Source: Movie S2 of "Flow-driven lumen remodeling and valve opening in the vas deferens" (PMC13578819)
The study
The authors image the vas deferens, the muscular duct that carries sperm from the epididymis, in living mice and in isolated tissue, and test how duct wall behaviour, luminal contents and kinase signalling are related after a drug stimulus.

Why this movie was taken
It is the knockout companion to a wild-type movie. The animal is an anaesthetised adult male Pih1d3 homozygous knockout mouse, whose sperm are immotile. The vas deferens is exposed through a scrotal incision and phenylephrine (PE, an adrenergic agonist; in vivo protocol 10 µL of 10 mM) is applied onto the tissue surface. Single-panel colour bright-field stereomicroscope view; no fluorescent marker. The related wild-type figure labels the testis, cauda epididymis and vas deferens; nothing is labelled in the first and last frames of this file. No clock or scale bar is visible in those frames; the moment of PE application and the frame interval are not given. Many frames are repeats (about 485 distinct of 1488).

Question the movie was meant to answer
In a male with immotile sperm, what do the duct and its luminal contents do, if anything, after PE, and how does this compare with wild type?

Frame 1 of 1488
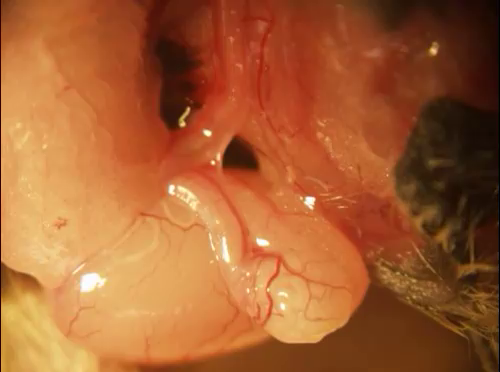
The vas deferens carries sperm from the cauda epididymis toward the urethra, through a narrow lumen wrapped in thick smooth muscle. In life, sympathetic nerves release noradrenaline and ATP onto that muscle, and the contractions drive sperm forward during emission. Phenylephrine engages the noradrenaline arm: it contracts mouse vas through α1-adrenoceptors, in part by releasing stored noradrenaline from the nerves [PMC9546997]. PIH1D3 helps assemble the dynein arms that power the sperm flagellum, so these knockout sperm cannot swim. The muscle should still have its receptors and contractile machinery, so the experiment can ask whether the wall's response, and any movement of the contents, needs motile sperm.

The organs lie exposed but still attached to their vascular supply, and their surface vessels are filled with blood. From anatomy, the large smooth body is probably the testis and the smaller, vessel-covered lobe beside it the cauda epididymis. The vas probably leaves the cauda, runs along the testis as a pale limb, bends sharply and continues into the cord. Beyond the bend the duct is darker and translucent, so it probably holds little of the milky, sperm-rich material that makes the cauda pale. The pale limb lies against the testis, which may lend it brightness. One frame cannot reveal contraction or flow, so I take this as the reference state.

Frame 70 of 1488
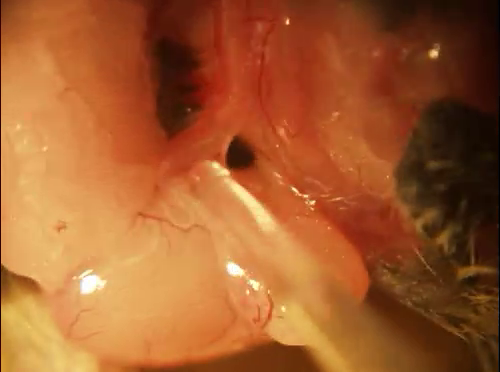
The duct is probably receiving its PE dose now, so this interval gives both the resting baseline and the likely start of the stimulus. Before the pipette arrives, the vas and the epididymal lobe hold their shape, with no visible wave or constriction. The muscle therefore shows no spontaneous contraction large enough to see from outside. The only other movement is a brief jerk of the whole field, recurring about every 24 frames. That regularity suggests breathing of the anaesthetised mouse, which carries every tissue and is not the duct's own activity.

The pipette then brings a drop to the bend of the tube and appears to release it: liquid now coats the bend and the neighbouring tissue, replacing their earlier sharp glints. PE must still diffuse through the connective tissue around the duct before it reaches the α1-receptors on the muscle, so the deeper layers probably respond later than the surface.

No contraction can be claimed yet, because the pipette hides much of the tube. The narrower gap beside the cord and the fainter vessels could reflect added fluid or pushing by the tip. PE can also constrict arteries, but this view cannot show that.

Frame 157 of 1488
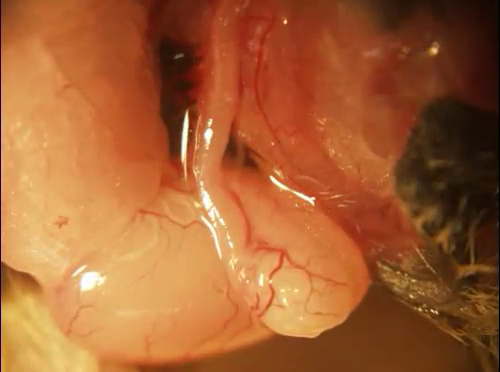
The knockout duct's smooth muscle is now contracting: the vas shortens along its length and pulls its own slack tight. Just after the pipette withdraws, the duct still turns sharply toward the testis. Over the following frames that kink steadily opens, until the duct runs as a firm, nearly straight cord, its visible path roughly 15% shorter. The cauda is drawn toward the cord at the same time, while the testis moves much less. Pull at the attached end makes elastic recoil from the pipette a weaker explanation.

This is probably the longitudinal muscle responding to PE, as α1-receptors acting through Gq raise calcium and activate myosin. In isolated mouse vas, PE gives just such a fast first contraction [PMC9546997]. The wall can therefore contract without motile sperm.

The duct also pales along its whole visible length as it tightens. Paling everywhere at once fits a thicker contracted wall, blood squeezed from it, or thinning of the applied liquid better than a front of contents. No travelling constriction is visible, so transport is not yet shown.

The cauda's vessels are clearly blood-filled again, so their earlier fading was probably mostly the pipette and fluid rather than lasting vasoconstriction.

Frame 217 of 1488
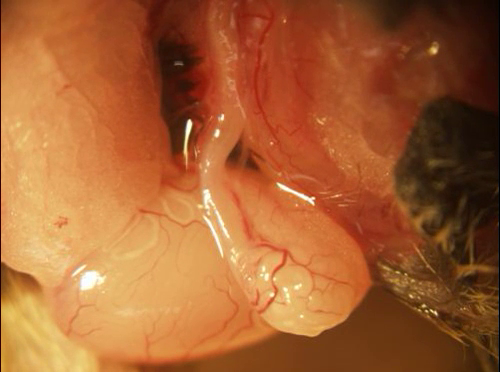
The first shortening reaches its peak and then begins to ease. The vas stays nearly straight and swings a little farther from the testis, then near the end bows into a shallow S, away from the testis below the cord and back toward it just above the cauda. The muscle is probably starting to lose tension, but the visible path has hardly lengthened yet.

The cauda has not dropped back; it creeps slightly farther toward the cord. Some of the new bow could therefore come from its two ends lying closer together, or from duct sliding in from above, rather than from relaxation alone.

Reversal of the duct's swing favours a transient contraction over lasting displacement by the pipette. The muscle may be pumping calcium back into its stores while PE is still present. Alternatively, circular muscle may be squeezing and so elongating the tube, but I see no clear narrowing or travelling ring.

The duct keeps the paler look it gained during shortening, without a pale front moving along it. Movement of its contents is still unresolved.

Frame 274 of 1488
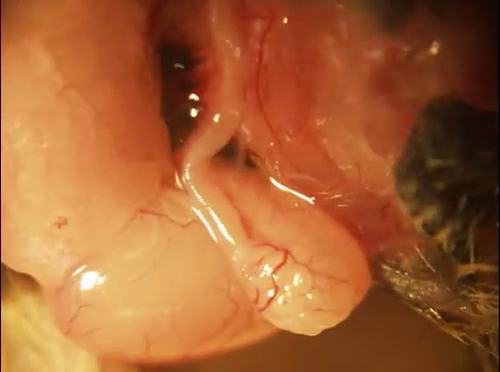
The vas is now clearly giving back length, and its shallow S becomes a sharp double bend. The lower bend moves steadily toward the testis and the upper turn just below the cord tightens, so the visible path lengthens by several percent. This smooth, one-way change best fits longitudinal muscle losing tension, with elastic recoil of the wall and its connective tissue restoring slack. It completes the visible rise and fall of a first contraction.

The return is only partial. The duct remains less folded than the kink seen just before the first shortening, and the cauda has not slid back but stays drawn toward the cord. Some tension may therefore persist, or the moved tissues may simply rest in a new position.

The limb nearest the cauda grows a little paler and milkier, while the duct beyond the bend changes little. Sperm-rich material beginning to enter from the cauda could do this, but this limb lies against the testis, so brightness from behind it may contribute. No clear narrowing, travelling ring or discrete bolus appears.

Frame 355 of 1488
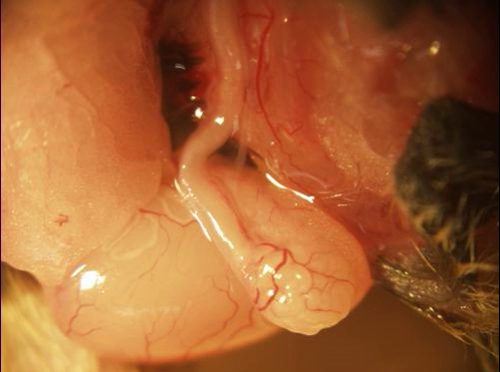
The vas settles into a partly slack state. Most of the remaining shape change comes early in this interval and then nearly stops: the upper turn opens into a rounded curve and the lower bend beside the testis settles only a little further. The visible path is still about a tenth shorter than just before the first shortening, and the cauda stays raised toward the cord, so I cannot say the muscle has returned to rest. Low residual tone, or tissues held in a new position, would look alike.

The stretch from the cauda toward the lower bend keeps turning paler and milkier, to about a third of the visible duct's length. Beyond it the duct stays darker or even darkens slightly. A change that spreads from the cauda end fits sperm-rich contents entering the proximal vas better than blanching of the whole wall. The testis behind this limb still prevents certainty.

No second shortening or ring of constriction appears. PE has probably not been washed away, so the pause would fit a phasic response, although dilution or receptor desensitization could also explain it. The finer vessels appear as the image sharpens, so they are not evidence of vasodilation.

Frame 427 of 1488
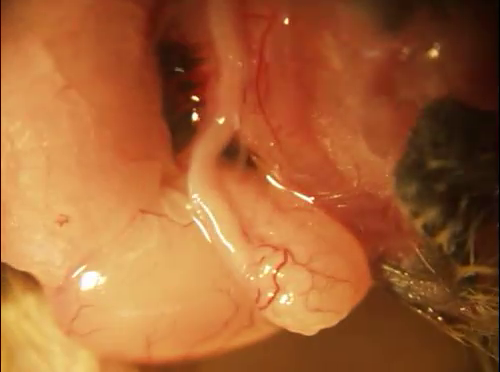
The vas has begun to take up slack again, probably because its longitudinal muscle is starting a second, slower shortening. After a brief pause, the lower bend draws steadily away from the testis and opens into a gentler curve. The upper turn hardly moves, the testis stays put and the cauda has only just begun to edge toward the cord, so the path between these ends becomes slightly shorter. The bend is still far from the straight cord of the first response.

No pipette is present, which makes active tension more likely than handling, although a distal segment out of view could be pulling the duct upward. A tube filling with contents could also stiffen and straighten. In isolated mouse vas, PE gives a fast contraction followed by a maintained one [PMC9546997], and this slower pull may be the second part.

The milky stretch still ends near the lower bend, a little over a third of the way along the visible duct, and the duct beyond it is only slightly paler. I see no travelling ring. The finer vessels soften because this frame follows a breath, which is not evidence of vasoconstriction.

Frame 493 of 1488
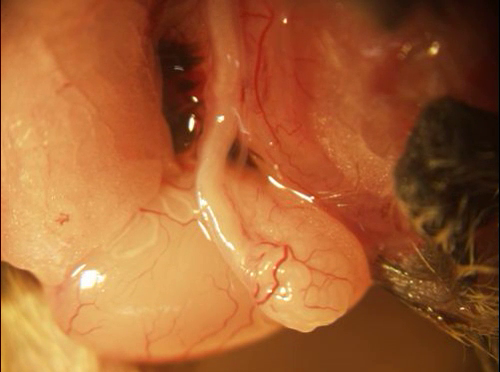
The contents of the vas are probably moving now: a milky zone spreads up the duct from the cauda side, past the lower bend and into the segment that was darker before. Its edge advances from a little over a third to nearly half of the visible duct. That segment lies beyond the testis, in front of a dark gap, so pale tissue behind it cannot explain the change. The advance far exceeds the slight rise of the cauda, so sliding of an already pale wall cannot account for most of it either. With no sperm marker, sperm-rich fluid remains an inference, and local blanching of the wall is an alternative, but a one-way front continuous with the pale cauda fits filling best. These sperm cannot swim, so pressure from muscle in the cauda or duct would have to drive it.

The second shortening continues as a slow, sustained pull. The bend beside the testis keeps opening and the cauda starts to rise toward the cord. Longitudinal muscle tension would explain this, and filling may help stiffen the tube. The wall shows no travelling ring or separate bolus, so the movement looks like slow filling rather than a visible peristaltic wave.

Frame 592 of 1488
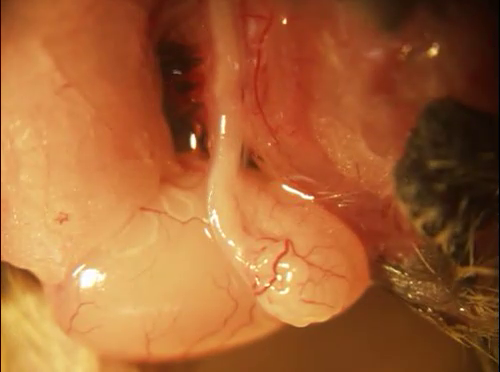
The second shortening is gaining strength: the longitudinal muscle of the vas now takes up most of the remaining slack. The bend beside the testis moves steadily away from it, and the turn below the cord opens too, leaving a nearly straight duct with one shallow curve above the cauda. The cauda is drawn toward the cord by about a quarter of the duct's width while the testis moves far less. A pull on the cauda argues against passive settling.

The gradual rise, without a twitch, suggests tonic contraction. In mouse vas, Rho-kinase inhibitors reduce PE contractions [PMC3749770], so calcium sensitization through Rho-kinase is a reasonable candidate, but nothing here reports it. Muscle farther along the duct, out of view, may contribute to the pull.

The milky zone continues past the middle of the visible duct and then slows, leaving the segment toward the cord darker. Sperm-rich contents have therefore probably been pushed into the proximal vas while the wall contracts, although the sperm are immotile. Filling could also be helping to straighten the tube. I see no clear narrowing or travelling ring, so which muscle supplies the pressure is unknown.

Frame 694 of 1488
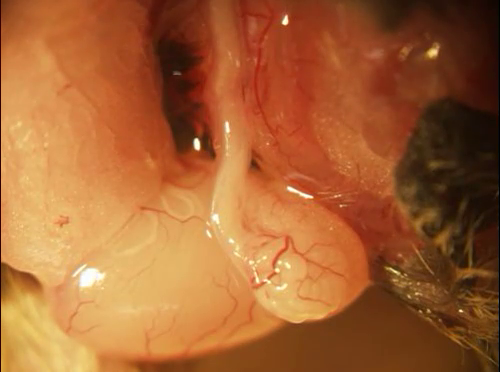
The second shortening is reaching a hold rather than reversing. The cauda is still drawn slightly farther toward the cord before it stops, which argues against loss of tension in the vas. The duct shifts away from the testis below the cord and its bend above the cauda becomes more angular, but its visible path does not lengthen measurably. The same length now follows a slightly different course because its lower end has moved and the tube has swung sideways.

This fits the longitudinal muscle keeping its tone. Smooth muscle can hold force with modest calcium once myosin is phosphorylated, but neither is measured here. A tube filled with contents would also resist folding, so stiffness from filling and tone from the muscle may both contribute.

The milky zone stays in the proximal duct and whitens a little further near its leading edge, without advancing much. Retention argues against a passing optical change. No travelling ring or bolus appears, so any further flow of the immotile sperm is slow or hidden.

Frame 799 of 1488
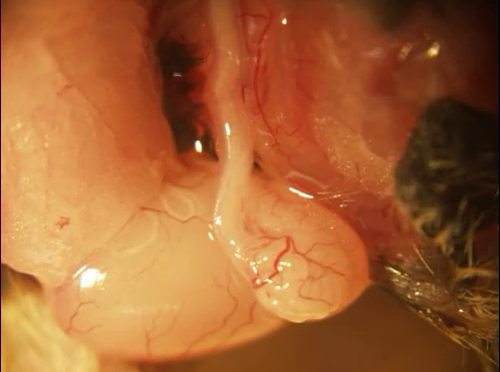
The vas holds the state it reached at the end of the second shortening. Its course from cord to cauda stays almost the same, and the lower bend shifts only marginally away from the testis, too little to count as a third shortening. The cauda remains drawn toward the cord.

The longitudinal muscle is probably holding tone. Smooth muscle can maintain force at low calcium through slowly cycling crossbridges, the "latch" state, but that is a guess here. The same shape could also result if friction, the mesentery or the filled lumen held the duct in place, so stillness alone cannot prove tension.

A gentle bend begins to form higher up, where the duct enters the cord. Local slack or uneven muscle tone could produce it.

The milky stretch persists and its edge whitens slightly, so the material that probably entered from the cauda has not run back. The cauda keeps its visible coils and vessel pattern, but a lobe much larger than the lumen of the duct could supply this volume without visibly shrinking. No travelling ring or bolus appears.

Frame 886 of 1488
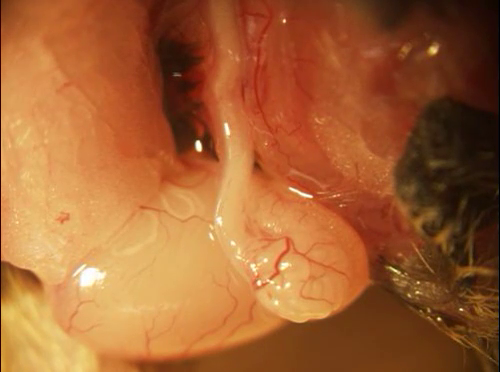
The vas mostly keeps its shape, with no third shortening. The cauda, however, begins to drift very slightly back from the cord, and the small bend in the upper duct becomes a little more distinct. Both fit a slow, partial loss of tension after the second contraction, although these shifts are small and settling could look the same.

The two earlier shortenings may be an early phasic response and a slower, sustained second one, now fading. Falling PE at the receptors, desensitization, or a shifting balance between calcium entry and removal could each explain this, and the movie cannot choose between them.

The milky stretch stays in the proximal half of the visible duct as tension eases. Its persistence favours retained contents over a blanching that depends on contraction. The duct wall shows no ring or discrete bolus, and any further advance is too small to call. The finer vessels stand out only because the focus sharpens.

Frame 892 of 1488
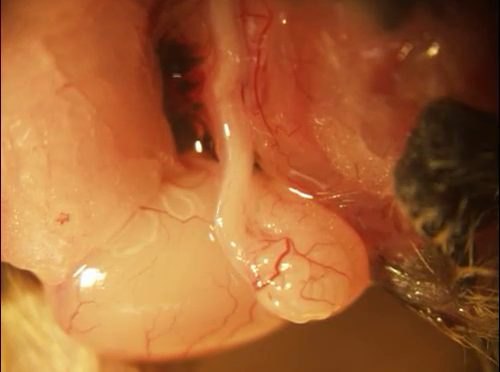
The vas itself does not respond in this short interval: its muscle neither shortens nor lengthens, and the duct keeps the shallow S of the plateau. Testis, cauda, duct and surrounding hair smear together for a moment, then all return to their former places. Shortening of the duct muscle would instead change the path between cauda and cord, and that path is the same before and after.

This is one more of the brief whole-field jerks that have recurred about every 23 frames since before PE was applied. Their regularity makes breathing of the anaesthetised mouse the likely cause, rather than a chance bump to the stage. The duct's slow shortenings last many breaths, so breathing cannot explain them.

Because everything seems to move as one, the quick return does not test whether muscle tone or passive attachments hold the duct's shape. The milky stretch of the duct is unchanged once the view settles, so a breath does not visibly shift its contents.

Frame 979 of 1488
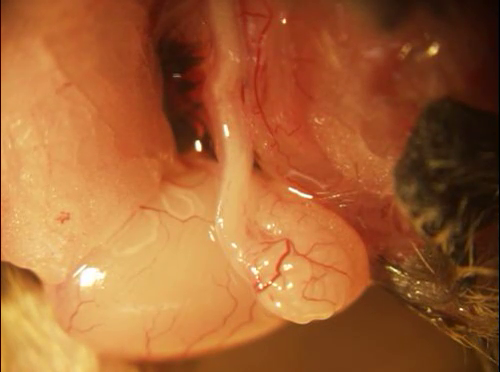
The vas shows no third shortening, but the tissue is not wholly still. The cauda continues to drift slowly back from the cord, and the bend in the upper duct tightens a little, while the testis holds its place. A gradual fall in longitudinal tone would do both, letting the cauda return partway and slack collect where the duct is least held. Settling of the tissues could look alike, because the motion is small.

Fading PE at the receptors or their desensitization are possible reasons for such easing, though neither is measured. Breathing jerks continue at their regular pace and leave no visible contraction behind.

The milky stretch remains in the proximal half of the visible duct and does not drain back as the cauda drifts. That fits contents now held in the vas. No ring or swelling passes along the wall, and the cauda keeps its coils, so any further transport of the immotile sperm is slow.

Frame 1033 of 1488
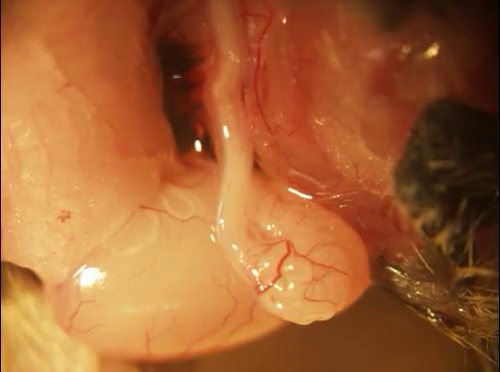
The vas still does not shorten again. The slow drift of the cauda away from the cord continues by a very small amount, and the upper bend settles slightly lower and sharper, while the lower duct keeps its course and calibre. Low and falling muscle tone fits this better than a new contraction, but passive settling cannot be excluded.

The brief shared movements of testis, cauda, duct and hair keep coming at the regular interval seen from the start, so they are most likely breaths of the anaesthetised mouse. They neither trigger a contraction nor change the duct's path.

The milky stretch of the duct is retained without a clear further advance. The proximal vas therefore probably holds the immotile sperm pushed into it earlier, with no evidence of a second wave of transport. The wall shows no travelling ring or bolus and the cauda keeps its coils.

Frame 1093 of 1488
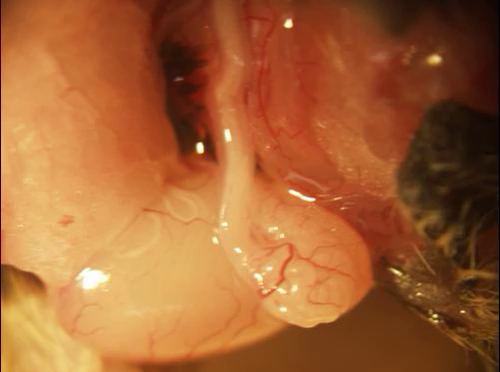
The vas again shows no contraction: its lower course and calibre hold, while the cauda settles a fraction farther from the cord and the upper bend remains clearly sharper than early in the plateau. These slow changes fit fading tone or passive settling, and they have become very small.

Breathing jerks recur throughout the interval. At the very end, testis, cauda, duct and the surrounding hair shift together by a similar small amount, at the moment the next breath is due. A duct contraction would change the path between cauda and cord, which it does not, so this is probably the breath itself caught midway.

The milky stretch persists in the proximal half of the visible duct, with no ring or bolus passing along the wall. Contents that probably came from the cauda are therefore still held there, without sign of a fresh advance.

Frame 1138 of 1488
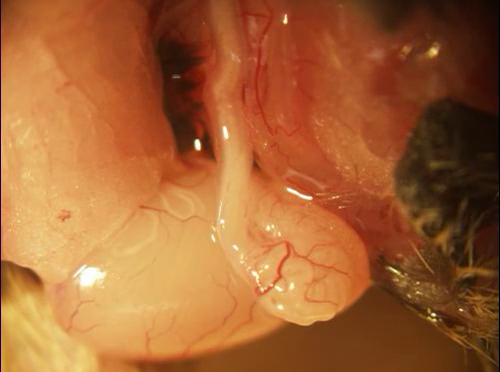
The vas remains without a new contraction. The cauda drifts back from the cord by a last small amount, and the duct otherwise keeps its shallow S, sharper upper bend and calibre. The partial return of the cauda leaves it still nearer the cord than before PE, so either some tone remains or the tissue has taken up a new resting position.

Early in the interval, testis, cauda, duct and surrounding hair return together from the shift seen last time, and the regular series then goes on. The duct's path does not change with them, so the movement comes from the animal's breathing, not from the duct's muscle.

The milky stretch is retained, and the darker segment just beyond its edge is becoming slightly paler. Slow onward seepage of contents could do this, but the change is slight enough that focus or lighting may contribute. No ring or bolus passes along the duct. The vessels and cauda coils are crisper only because focus improves.

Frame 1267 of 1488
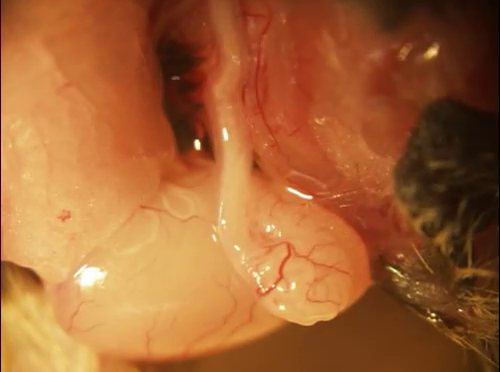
The vas remains mechanically quiet: its longitudinal muscle neither shortens nor gives back measurable slack, and the slow return of the cauda has almost stopped. The shallow S, the sharper upper bend, the calibre and the testis are essentially unchanged. This lengthening quiet makes a slow third response less likely, but it still cannot separate low steady tone from full rest.

The pale zone appears to creep a little farther toward the cord, with the segment just beyond the milky stretch growing slightly lighter. Contents may be seeping onward without any visible contraction, though the change is small and general brightness also drifts.

In the last frames the vessel beside the cord becomes fainter, but fine vessels on the testis blur with it, just after a breath has jolted the field. Focus or motion explains this better than PE constricting that artery. No ring or bolus passes along the duct and the cauda keeps its coils.

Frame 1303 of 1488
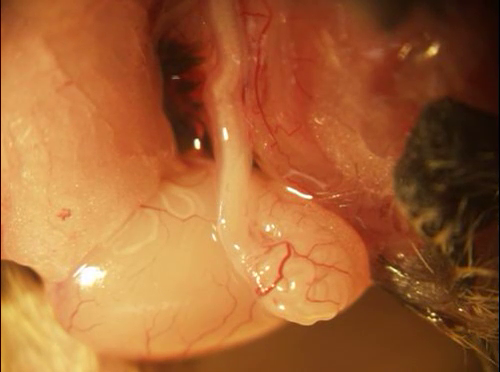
The vas stays mechanically quiet: its longitudinal muscle neither shortens nor gives back slack, and the duct runs the same shallow S between an unmoved testis and cauda. This adds time to the plateau without showing whether the wall holds low tone or is fully at rest.

The vessel beside the cord is clear again, and fine vessels on the testis sharpen with it. Surface detail recovers across separate tissues together after the breath, so the vessel gives no evidence of PE constricting and then releasing that artery.

The proximal duct keeps its milky look while the wall is still. That it outlasts the contraction fits contents held in the lumen better than blanching that depends on active squeezing. The duct shows no ring or bolus and the cauda keeps its coils, so nothing here shows the immotile sperm moving farther.

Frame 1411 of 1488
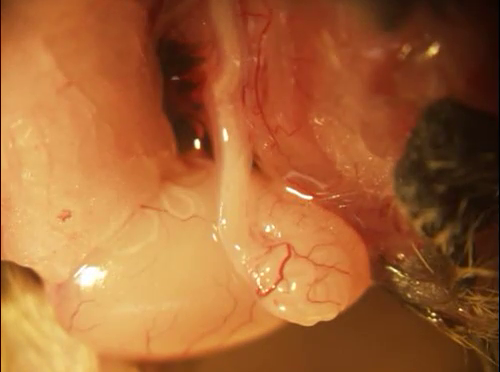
The vas remains mechanically quiet: its longitudinal muscle neither shortens nor gives back measurable slack, and the duct keeps the same shallow S and calibre between an unmoved testis and a nearly unmoved cauda. Several times, testis, cauda, duct and nearby hair shift together and return at the regular interval seen since the start. These are most likely breaths of the anaesthetised mouse, and none is followed by a contraction.

Continued quiet would fit PE fading at the receptors or their desensitization, neither of which is measured here, and the wall may hold low tone or have relaxed fully.

The milky stretch stays in place with a steady leading edge, so the contents that probably entered from the cauda are neither draining back nor clearly advancing. The duct carries no visible ring or separate bolus, and the cauda keeps its outline and coils, though slow flow within the filled segment could not be seen.

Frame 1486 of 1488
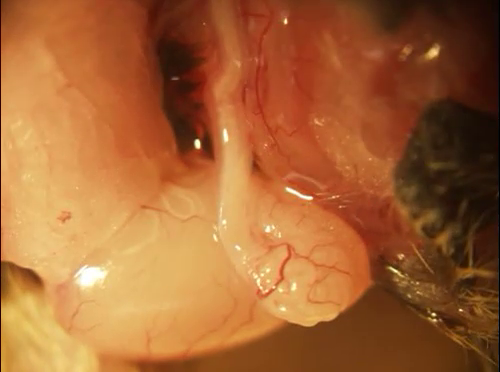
The vas ends the movie mechanically quiet, with its shallow S, calibre and sharper upper bend unchanged between an unmoved testis and cauda. Breaths still jolt the field without setting off a contraction. The duct has not returned to the sharp fold it had before the first shortening, and the cauda still sits nearer the cord than at the start. Residual tone, a filled lumen or a new resting position in the mesentery could each explain this.

Across the movie, the knockout duct shortened twice after the probable PE dose, first quickly and then more slowly. Sperm motility is therefore probably not required for the wall to respond, although no vehicle control is shown and a pull from duct out of view could contribute.

During the second shortening a milky zone spread from the cauda side past the middle of the visible duct, and it is still there. The companion wild-type movie shows a similar spread after PE. Immotile sperm have therefore probably been pushed into the proximal vas by muscle, without swimming. No sperm marker confirms what the milky material is, and no travelling ring shows how it was driven.

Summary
The vas deferens carries sperm from the cauda epididymis through a narrow lumen wrapped in smooth muscle. PE contracts it through α1-adrenoceptors. With no clock and many repeated frames, only frame numbers can time the events.

The duct was outwardly quiet until a pipette probably delivered PE, by about frame 70. By frame 157 it had drawn into a nearly straight cord, its visible path about 15% shorter, and the cauda was pulled toward the cord. From about frame 217 it gave back part of that slack, reaching a double bend by frames 274–355. A second, slower shortening began by frame 427, nearly straightened the duct by 592 and held through about 799, again drawing the cauda up. The cauda then drifted partway back until about 1138, and the duct stayed quiet to the end.

During the second shortening, mainly frames 427–592, a milky zone spread from the cauda side past the middle of the visible duct and remained. It is most likely sperm-rich contents. Brief whole-field jerks about every 23 frames, from before PE to the end, are probably breathing and triggered no visible contraction.

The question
The movie largely answers it. After the probable PE application, the knockout duct contracts and its proximal part appears to fill from the cauda, although the sperm cannot swim. This suggests that muscle can move them. Limits remain: no vehicle control, a pipette touching the area, and no sperm marker, so wall blanching is not fully excluded. No travelling ring or obvious cauda emptying appears.

The companion wild-type movie shows the same order: within seconds of PE the duct straightens, then a milky column spreads outward from the cauda over about a minute. In the companion ex vivo knockout movie, a pale mass grows at the distal end of the duct, which supports expulsion without motility. Relative speed or amount cannot be compared, because this file has no clock or scale.

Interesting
First, the response has two phases, fast then slow (frames 70–157 and 427–799). Isolated mouse vas also gives a fast, then maintained PE contraction [PMC9546997], and Rho-kinase inhibitors reduce PE contraction [PMC3749770]. I am fairly sure of the movements, unsure of the mechanism. Calcium and force recording with Rho-kinase blockers would test it.

Second, the milky front advances with the second shortening, not the first. Slow tone in the cauda or duct may drive filling, or filling itself may straighten the tube. I am fairly sure of the front, unsure of cause and effect. Labelled sperm, and ligating the duct at the cauda before PE, would separate these.

Third, a bend in the upper duct sharpens from about frame 694 to 1085 while the cauda drifts back, so the plateau is not wholly static. Fading tone, local contraction or pressure of contents against a narrower segment could explain it. I am moderately sure of the bend, not its cause. Marking the duct surface and imaging the lumen there would help.

